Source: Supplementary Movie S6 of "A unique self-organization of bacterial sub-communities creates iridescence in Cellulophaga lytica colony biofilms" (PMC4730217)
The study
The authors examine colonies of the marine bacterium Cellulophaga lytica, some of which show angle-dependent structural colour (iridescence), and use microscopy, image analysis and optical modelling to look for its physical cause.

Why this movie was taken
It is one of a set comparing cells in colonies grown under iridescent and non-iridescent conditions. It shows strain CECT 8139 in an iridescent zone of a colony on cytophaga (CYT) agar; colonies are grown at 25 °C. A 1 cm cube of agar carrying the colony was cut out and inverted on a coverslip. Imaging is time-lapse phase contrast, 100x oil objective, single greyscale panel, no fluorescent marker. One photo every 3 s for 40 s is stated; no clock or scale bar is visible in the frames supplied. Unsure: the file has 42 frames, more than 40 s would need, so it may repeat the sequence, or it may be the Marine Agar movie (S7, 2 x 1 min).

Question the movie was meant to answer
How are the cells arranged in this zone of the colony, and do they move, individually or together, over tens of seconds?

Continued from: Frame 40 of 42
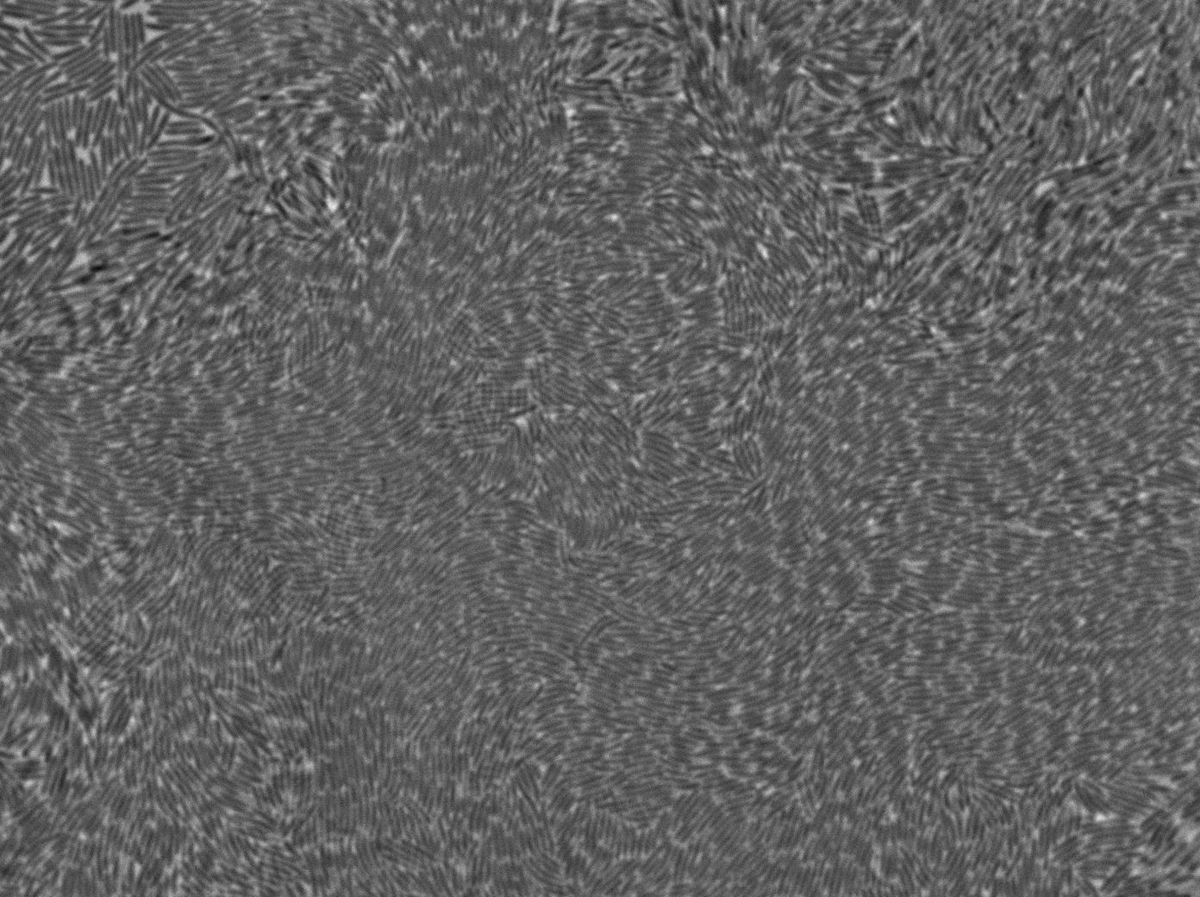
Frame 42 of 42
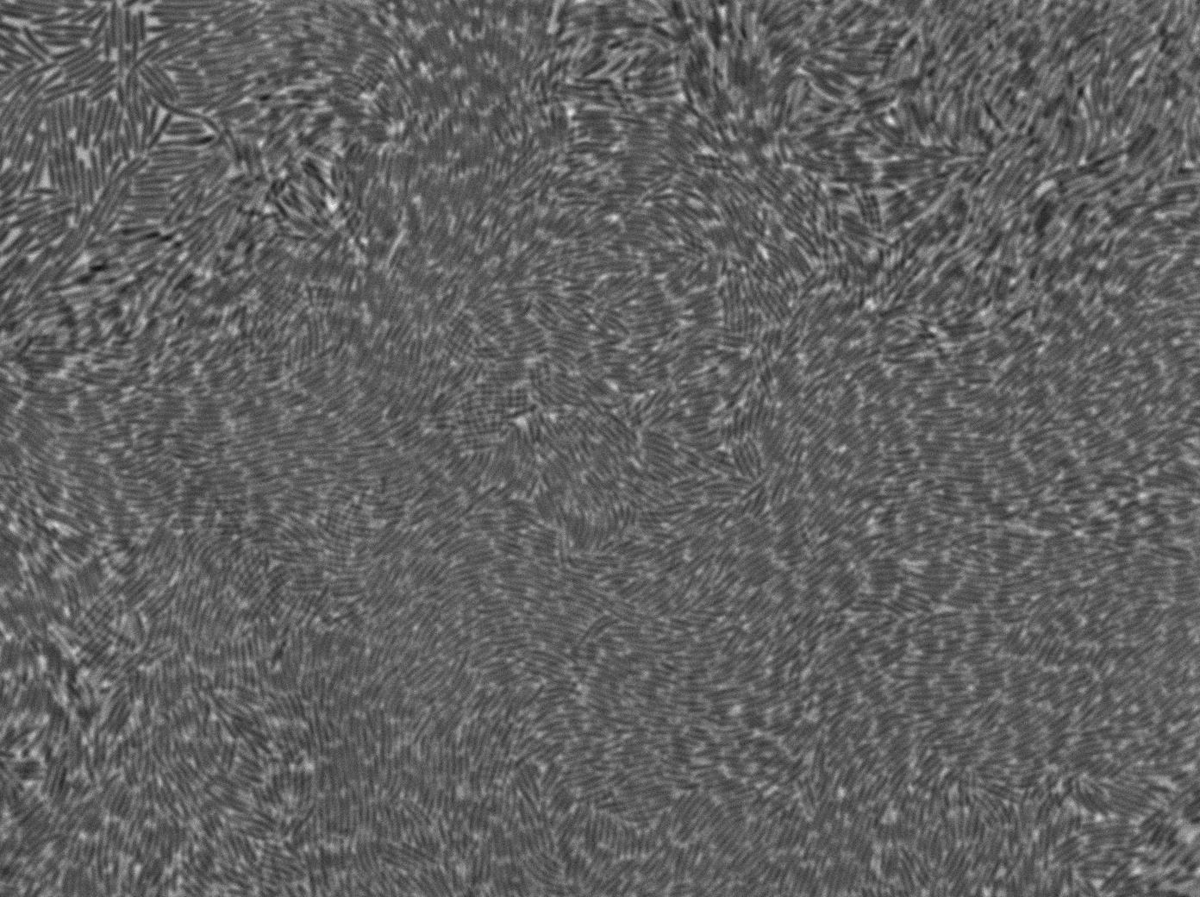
The three bands are still flowing in these last two intervals (about 2 to 6 s), and the ground between them is still anchored: the larger triangular junctions, the dark rods beside their bright gap, the crossed-layer patch and the lens-shaped cluster all hold their places. Contacts between rods change only slightly in so short a time.

Across the movie, each band carries its rods four to eight row spacings, or one to two cell lengths, lengthwise and in one direction, while the sheet's alignment hardly changes. Movement is thus collective and confined to channels, with slower individual adjustments elsewhere and in the loose corner. Lengthwise travel, opposite directions in different bands and the lack of pauses fit active gliding better than drift, settling or growth, although no motor is seen here. In earlier work, the same strain on this agar glided as single cells and in coordinated groups (PMC3531331).

Linking this moving, ordered packing to iridescence would need the spacing through depth and mutants that separate gliding from order.

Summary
*Cellulophaga lytica* rods form a crowded sheet in which neighbours lie parallel at nearly regular spacing. Their shared direction bends smoothly within domains and changes abruptly where domains meet. Through this sheet run three winding bands, each ten or more rods wide and together covering about 15% of the field, in which rods stream steadily lengthwise. Two bands run broadly one way and the third the opposite way, so this is not drift of the sample. The bands flow from the first frame to the last without reversing and carry their rods four to eight row spacings (one to two cell lengths). Between the bands, domains and a lens-shaped cluster hold still while gaps between rods open and close: one at the cluster's tip widens up to frames 12-13 and is gone by frame 18. In the loose corner a small bundle turns by about 20 degrees, mostly in frames 10-21.

The recording is continuous, with no loop or splice. The Marine Agar movie consists of two separate sequences, so this file is very probably S6. Its time base is uncertain: 42 frames span about 40 s at one frame per second, or 123 s at the stated 3 s. The other movies of this set also hold about one frame per stated second.

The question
The movie answers it well. Arrangement: cells are dense and locally parallel in domains that differ in direction, with looser bundles in one corner. Collective movement: yes, in persistent bands beside still domains, at about a seventh to a fifth of a row spacing per frame. With rows about 0.4-0.5 µm apart (410 nm in another *C. lytica* strain, PMC12376047), that is at most about 0.1 µm per second, far below the 1.7 µm per second of isolated *F. johnsoniae* cells (PMC8986121). Individual movement: visible in the loose corner, where rods shift and bundles turn, but single rods in the dense sheet were not followed. In the two non-iridescent movies (same strain on sNA agar, and strain CIP 103822), cells hold their places apart from drift of the whole field, whereas the iridescent colony on LN agar also streams. That fits an earlier report that gliding cells were absent in those non-iridescent conditions (PMC3531331). The link is a correlation; the movie alone cannot show that motion or this packing causes the colour.

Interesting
Flow without loss of order: rods in the bands travel within about 10 degrees of their own axes, and where local alignment was clear in both the first and last frames, it changed by a median of only 8 degrees. The colony can therefore exchange cells while keeping an ordered pattern. I am sure of the flow and fairly sure that gliding drives it. Sparse fluorescent labelling and a gliding-deficient mutant would test this.

Crossed layers: a cross-hatched patch near the centre persists from frame 1 to 42. Rods may be stacked in layers whose directions differ, which would alter how the stack diffracts light. I am moderately sure. Confocal sections of membrane-stained cells, or electron microscopy of fixed sections, would test it.

A bent dark outline: beside a junction in the loose corner, a long, curved outline is present throughout. It hooks around the gap by frame 13, straightens by frame 34 and reaches farther by frame 40. It could be one elongated, flexible cell or rods lined up end to end. I am unsure. A membrane stain would reveal any septa or separate cell ends.

